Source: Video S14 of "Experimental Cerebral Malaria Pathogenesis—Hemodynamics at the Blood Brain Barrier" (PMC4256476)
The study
The authors use intravital confocal microscopy through a craniotomy in anaesthetised CBA/CaJ mice to compare blood cells and flow in small vessels of the brain cortex between Plasmodium berghei ANKA infection (experimental cerebral malaria, ECM) and P. yoelii 17XL infection (heavy parasitaemia without neurological signs).

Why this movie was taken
It is one of a series in which one leukocyte type at a time is labelled; this one is the macrophage movie for a P. berghei ANKA infected mouse with ECM (imaged on day 6–8). Green: Pacific blue-conjugated anti-CD11b, injected intravenously and shown in green, a surface label the authors use for macrophages. Red: Evans blue, injected intravenously to show the vessel lumen; unlabelled blood cells appear dark against it. The vessel of interest is a cortical postcapillary venule. The parasite strain carries GFP, but the caption does not say whether it is displayed. Single panel, 14 frames, printed clock 0.00 to 21.19 s (about 1.6 s per frame). Scale bar 20 µm.

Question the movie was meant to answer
Where are the CD11b-labelled cells relative to the vessel, and how do they behave over time in a mouse with ECM?

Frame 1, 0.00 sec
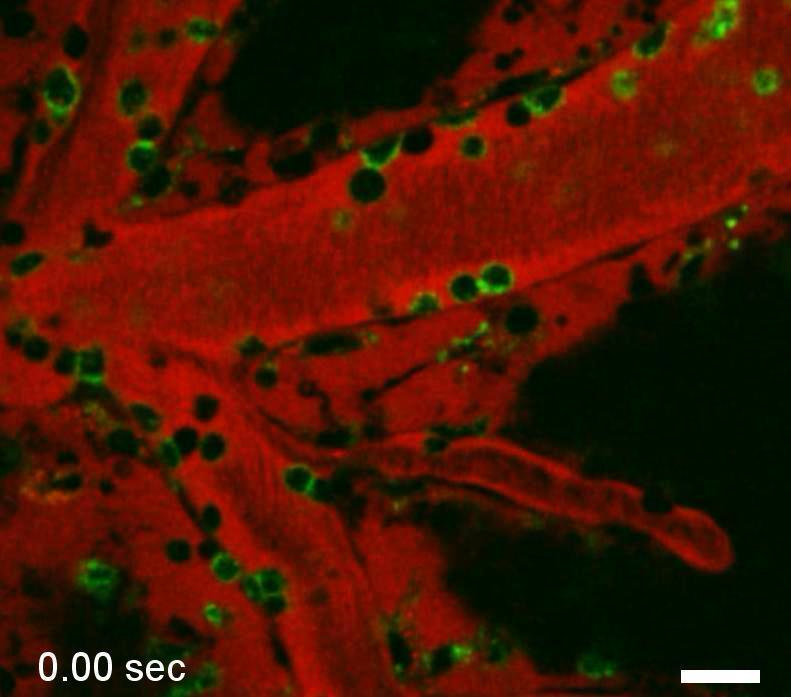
This is a postcapillary venule in the mouse cortex, about 35–40 µm wide, joined by two tributaries and a small side vessel. These vessels collect blood from capillaries and are the usual site where leukocytes attach, because inflamed endothelium there displays adhesion molecules and wall shear is lower than in arterioles. Healthy endothelium, sealed by tight junctions, keeps albumin-bound Evans blue in the lumen and admits few leukocytes. The movie asks whether CD11b⁺ cells in ECM travel with the blood, hold to the wall or lie outside it.

The barrier already appears to be failing: Evans blue fills broad areas beyond the thin dark vessel walls yet stops sharply at unstained tissue. Leaked plasma is probably held in the perivascular space, where this dye collects around venules in ECM (PMC3486917). CD11b outlines rounded cells along the luminal face of the venule and tributaries. Irregular labelled cells and fragments lie outside; these may be resident perivascular macrophages or microglia, which also carry CD11b, rather than emigrated blood cells. Unlabelled round cells of about 7–10 µm sit among the adherent ones, probably other leukocytes such as T cells. The central lumen lacks distinct cells, probably because fast erythrocytes blur during scanning, so flow probably continues. Firm adhesion is likely, but one frame cannot separate it from slow rolling. CD11b also marks monocytes and neutrophils, so "macrophage" is the authors' assignment.

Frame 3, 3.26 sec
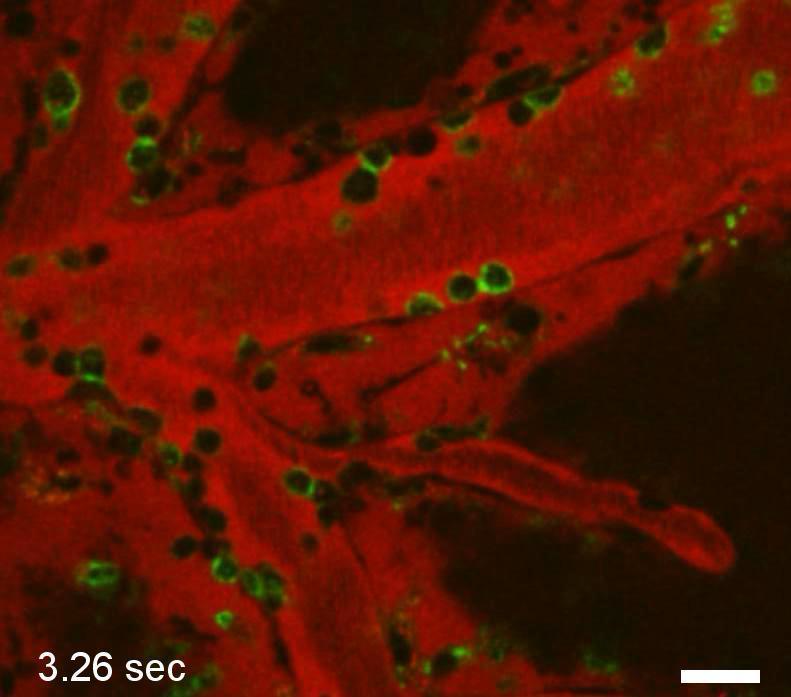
Most CD11b⁺ cells are now seen to be held by the wall: the row on the main venule's lower side and the cell at the junction stay within about a micrometre over 3.26 s. Free blood cells would cross the whole field in that time. This favours firm adhesion, though creeping too slow to see here remains possible. In other inflamed endothelium, firm arrest is attributed mainly to the integrin LFA-1, while CD11b/CD18 chiefly supports crawling (PMC10503216); both bind ICAM-1.

Some attachments are weaker. Two unlabelled or faintly rimmed cells in the branch advance about 2 µm toward the junction, and cells on the main venule's upper wall about 1 µm the same way, as expected for slow rolling. One unlabelled cell leaves its place beside a CD11b⁺ cell while others appear along the wall nearby. Along the branch's opposite wall, an unlabelled cell moves about 9 µm and then 5 µm between frames, if it is one cell. That is 3–6 µm/s, near the rolling speed of monocytes in ECM (PMC4102563).

Most labelled bodies outside the vessels stay put, but a bright fragment beside the branch shifts about 3 µm. The unstained tissue brightens evenly and abruptly, so this is not evidence of fresh leakage.

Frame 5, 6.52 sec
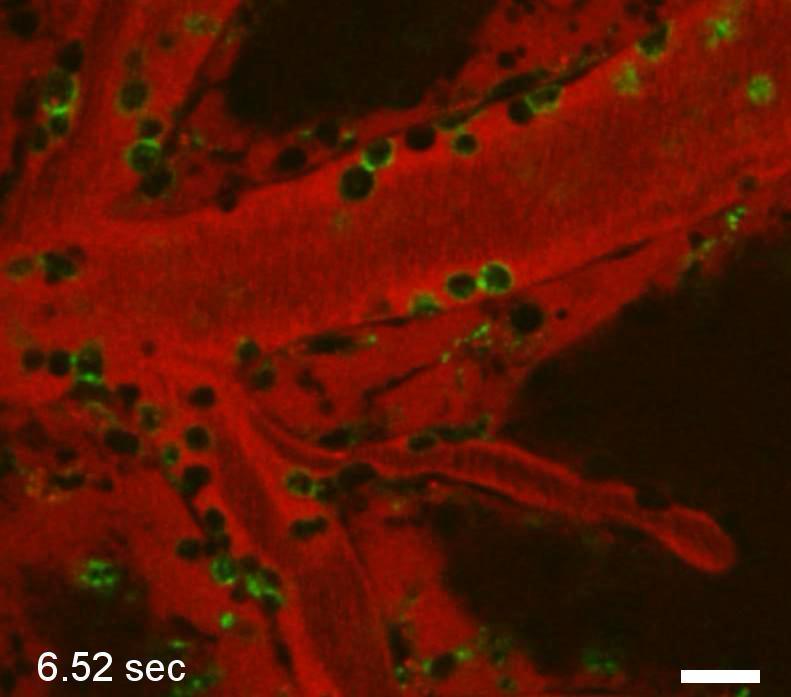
The venule wall continues to hold most CD11b⁺ cells: the row on the lower side and the cell at the junction remain within about 1 µm, extending their arrest to 6.5 s. Beside them, the rear of two cells in the branch advances about 3 µm, roughly 0.9 µm/s on average, while the cell ahead moves less than 1 µm overall. Flow pushes on both, so this unequal progress suggests that each is slowed by its own bonds breaking and re-forming.

A weakly CD11b-rimmed cell also drifts about 3.5 µm downstream in the main venule beyond the junction, so some labelled cells may roll too. On the branch's opposite wall, an unlabelled pair now sits beneath a stationary CD11b⁺ cell; these are probably new arrivals, but frame spacing prevents tracking them. Fine bands across the small side vessel probably mark erythrocytes passing during the scan, implying that flow persists.

Outside the vessels, the bright fragment beside the branch shifts another 1 µm while other labelled cells stay put. Cells on both sides of the wall change sharpness together, so a slight focal shift, not CD11b loss, probably explains the fading rims.

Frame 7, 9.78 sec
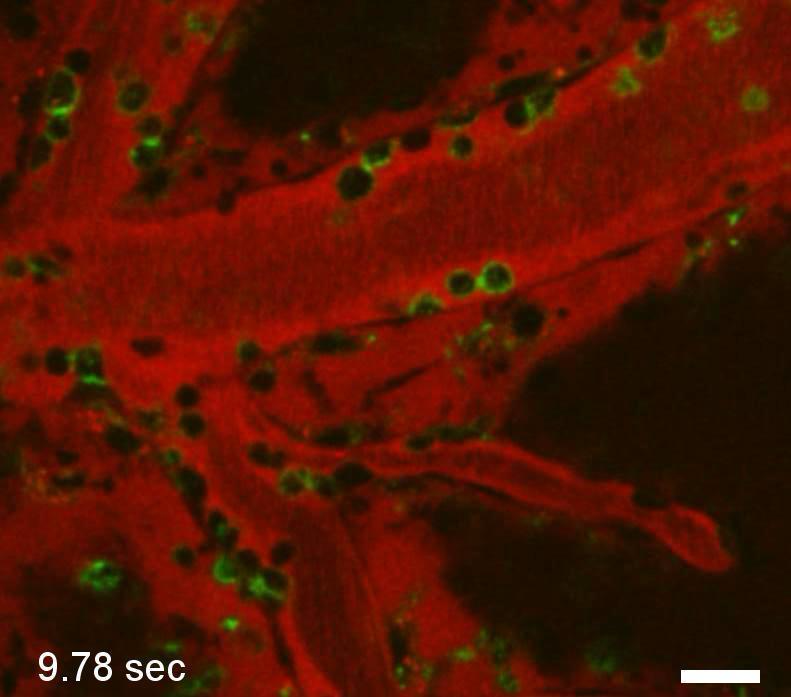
The venule wall is now separating two behaviours more clearly: most CD11b⁺ cells hold, while unlabelled cells turn over beside them. The labelled row on the main venule's lower side remains within about 1 µm, extending its arrest to 9.8 s. Two labelled cells are exceptions. One upstream shifts about 3 µm downstream in a single interval and then slows; the weakly rimmed cell beyond the junction drifts nearly 4 µm more.

In the branch, the rear of the two cells nearing the junction moves about 3.5 µm in 1.6 s, then nearly stops, while the front cell covers about 4 µm more evenly. Such stop-and-go motion fits bonds breaking under shear and re-forming. Ahead of them, an unlabelled cell seems to move 3 µm upstream and back; successive cells touching the same place are likelier.

On the opposite wall, the unlabelled pair disappears, and another pair lies about 20 µm nearer the junction, past a stationary CD11b⁺ cell. If these are the same cells, they rolled at several µm/s, but they could be different ones. Firm CD11b⁺ adhesion therefore probably coexists with continually renewed, weaker attachments. Outside, only the bright fragment beside the branch shifts noticeably.

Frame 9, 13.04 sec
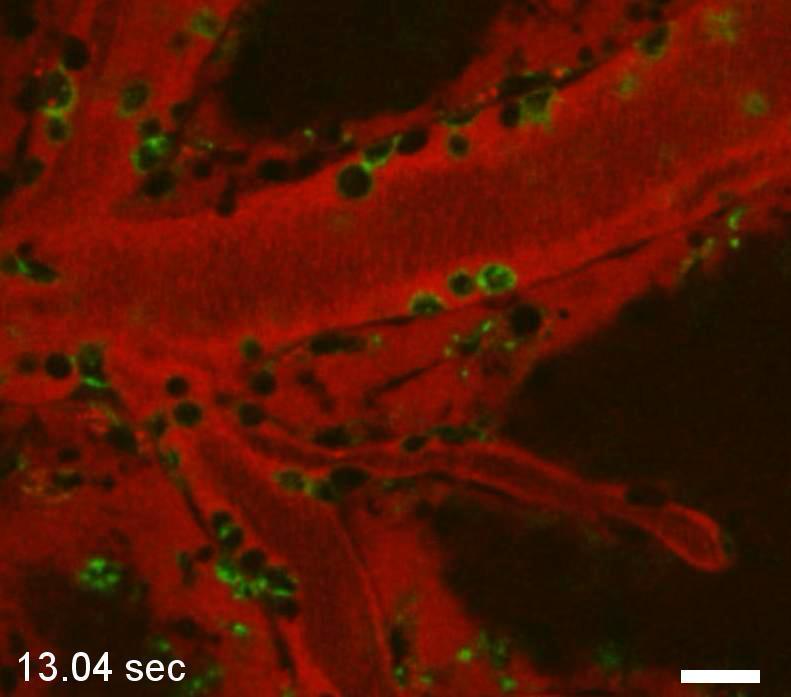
The branch continues to pass weakly held cells toward the main venule while the wall keeps its CD11b⁺ cells. The labelled row on the venule's lower side has not moved, so its arrest now reaches 13 s. The two cells entering the junction advance about 4 and 3 µm; the leader makes most of its move late, and the follower resumes after its near stop, again fitting bonds that break and re-form.

On the opposite wall, a similar pair appears about 8 µm nearer the junction, then only one weakly rimmed cell remains. If these are the same cells, they rolled at about 5 µm/s, making the earlier rolling interpretation more plausible, and one then probably detached. Unlabelled cells also leave the lower branch wall and the venule wall beside the junction. Arrested CD11b⁺ cells may slow passing leukocytes, though inflamed endothelium alone could do so.

Outside the branch, the bright labelled fragment has now shifted about 8 µm in 13 s, roughly 0.6 µm/s, while a labelled cell in unstained tissue nearby stays within 1 µm. Neutrophils crawl at about 0.17 µm/s in inflamed muscle venules (PMC4007766), so a focal plane sliding along a slanted cell process is likelier than migration.

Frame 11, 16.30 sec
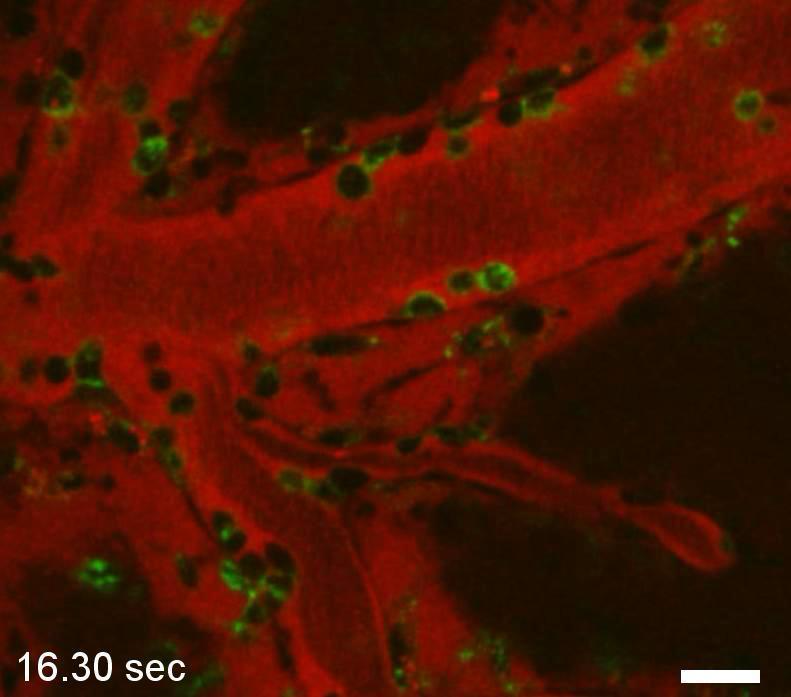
Blood leaving the branches keeps delivering cells to the wall, while CD11b⁺ cells already on the venule stay arrested: the lower row has now held for 16.3 s. The two cells in the junction creep on about 4 and 3 µm, averaging roughly 1.3 and 1.0 µm/s. The leader slows as the follower speeds up, so each responds to its own bonds rather than being carried by a common drift.

Ahead of them, a third, unlabelled cell appears within 1.6 s and keeps its place for one interval, where similar cells have paused before. This is probably another brief contact, arriving from the stream or rolling in between frames. The single cell on the branch's opposite wall now barely moves. Two unlabelled cells newly appear in the CD11b⁺ cluster on the branch wall; sharper rims there mean a focal shift may have revealed them.

Curved bands now follow the confluence into the main venule, probably erythrocyte-rich and plasma-rich streams running side by side. Flow therefore probably persists despite the crowded wall. Outside, a labelled strand now joins the bright fragment to the cluster, suggesting that both belong to one branched cell, and a small Evans blue-rich body appears beside the main venule's upper wall.

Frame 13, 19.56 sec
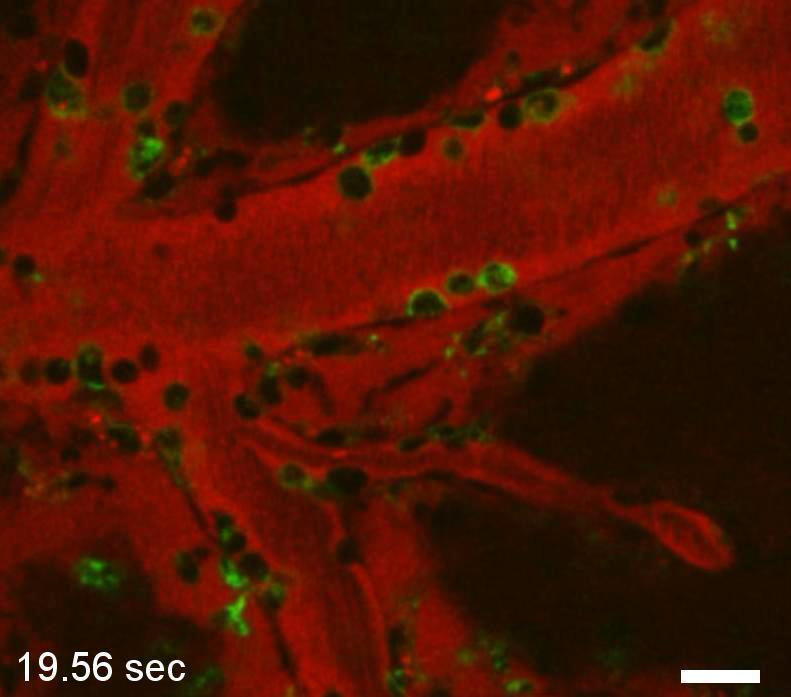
Blood flow is exchanging the loosely held cells along the wall while the arrested CD11b⁺ cells stay: the lower row on the main venule has now held for 19.6 s. In the branch, unlabelled cells that appeared in the CD11b⁺ cluster last interval are mostly gone within 1.6 s, so many contacts probably break almost as fast as they form, although focus changes too. Another unlabelled cell appears on the opposite wall.

At the junction, the follower slows to about 0.7 µm/s. The leader probably moves 2–3 µm, then about 7 µm, ending beside a stationary CD11b⁺ cell, which fits roll-and-pause motion. The third cell is lost or overlapped midway, so identities are uncertain here.

Upstream in the main venule, a CD11b⁺ cell shifts about 3 µm downstream, then holds as unlabelled neighbours change position around it; not all labelled cells are firmly arrested.

Just outside the branch wall, a branched, strongly CD11b⁺ body about 10 µm long comes into view within 1.6 s, where the strand and fragment were. Leukocytes do not spread that fast, so the optical section has probably reached more of one cell. Its shape suggests a perivascular macrophage already in place, not a cell that has just crossed the wall.

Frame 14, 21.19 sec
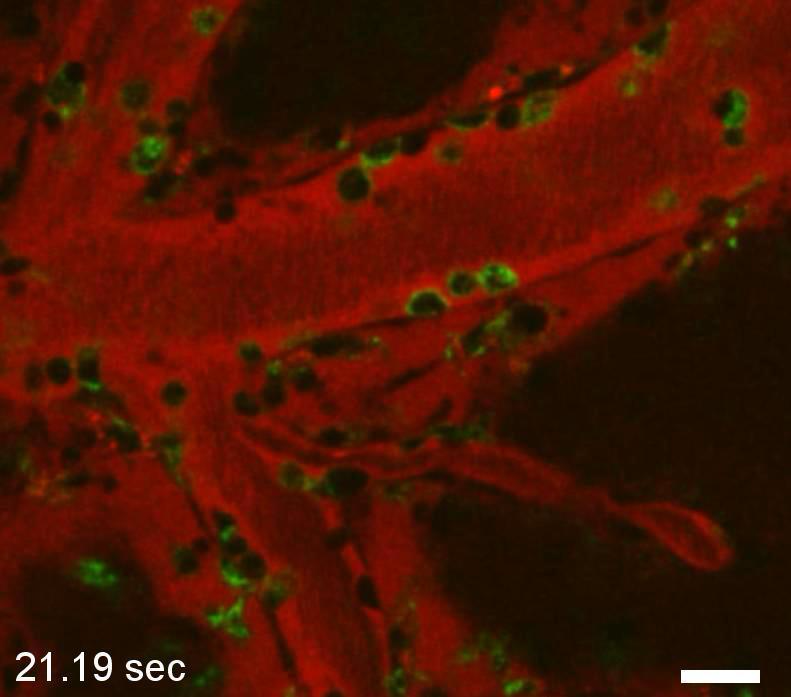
The venule wall ends the movie as it began: firmly holding most CD11b⁺ cells while blood keeps exchanging weakly held, mostly unlabelled ones. The lower row has now been arrested for 21.2 s. Past the junction, the probable leader and the cell beside it vanish from next to a stationary CD11b⁺ cell, which stays; they probably detached into flow. The follower moves under 1 µm, nearly stopped again.

On the branch's opposite wall, an unlabelled cell sits about 5 µm nearer the junction, if it is the same one, and an elongated cell appears behind it, interrupting the plasma layer; shear or crowding may be stretching it. Upstream, the CD11b⁺ cell that had shifted moves little as unlabelled cells rearrange around it.

Outside the branch, the branched CD11b⁺ body shows its arms more separately, again probably through changing focus. The Evans blue-rich body by the upper wall is brighter still and may be a cell that has taken up leaked plasma, though focus could brighten it too. No cell is seen crossing the wall. In another ECM study, monocytes were not seen leaving vessels in up to 1.5 h, and stellate cells outside were judged resident perivascular macrophages (PMC4102563). Twenty-one seconds can neither test nor exclude exit.

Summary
In this ECM mouse, the cortical venule acts as a sticky wall beneath flowing blood. CD11b⁺ cells line the lumen from 0 s. The lower row on the main venule and the cell at the junction stay within about 1–2 µm to 21.19 s, as expected for firm adhesion. In other inflamed endothelium, integrins binding ICAM-1 hold such cells, with CD11b/CD18 more tied to crawling (PMC10503216); the movie does not test this.

Other cells are held less firmly. Two mostly unlabelled cells creep through the junction at about 0.8 µm/s on average, pausing and resuming; the leader probably detaches by 21.19 s. That is faster than neutrophil crawling in muscle venules (about 0.17 µm/s, PMC4007766) and slower than monocyte rolling in ECM (about 5–6 µm/s, PMC4102563). Faster cells on the branch's opposite wall, if correctly matched, fit rolling. Contacts in the branch turn over within single 1.6 s intervals, partly through focal shift. Passing bands and continual exchange imply that flow persists.

Evans blue surrounds the vessels throughout and does not increase, so leakage preceded filming. Labelled cells outside need not have emigrated: similar ones line non-leaking vessels in the study's hyperparasitaemia movie, and resident perivascular macrophages explain them well (PMC4102563). No cell is seen crossing the wall.

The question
The movie answers this partly. CD11b⁺ cells lie mainly against the luminal wall of the venule and its tributaries, with others outside (0 s). Comparing 0, 6.52, 13.04 and 21.19 s shows clear arrest of the lower row and junction cell, while a minority of labelled cells creep. Outside, a fragment shifts about 8 µm by 13 s and a branched body appears after 16.30 s; both are probably one perivascular cell sampled by a changing focal plane, so migration is not shown.

Location and short-term adhesion are therefore well supported. One focal plane and 1.6 s spacing leave fast rolling and some identities uncertain, and 21 s is too short to show slow crawling or transmigration. CD11b cannot separate macrophages from monocytes, neutrophils or microglia. In the hyperparasitaemia movie, fewer leukocytes adhere and Evans blue stays inside, but two single fields cannot tie the behaviour specifically to ECM.

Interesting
1. CD11b⁺ adhesion looks graded. A weakly rimmed cell on the upper wall drifts about 6 µm over 21 s, an upstream labelled cell about 10 µm, and one beyond the junction about 9 µm in 11 s, if each is the same cell throughout, while the lower row holds. Different subsets or activation states could explain this. Confidence is moderate. Ly6C/Ly6G labelling, faster volumetric imaging and integrin blockade would test it.

2. Leaked Evans blue stops sharply at unstained tissue, with cells inside the stained zone. The glia limitans may confine plasma and cells after the endothelium fails. The boundary is clear; its identity is a guess. Astrocyte endfoot and laminin labelling with differently sized tracers would test it.

3. A branched CD11b⁺ cell touches the branch wall just outside a cluster of adherent CD11b⁺ cells (17.93–21.19 s). A perivascular macrophage could help recruit leukocytes there, for example through chemokines. The contact is seen in one plane and the recruitment is a guess, so confidence is low. Repeated z-stacks, a perivascular macrophage marker and selective depletion would test it.

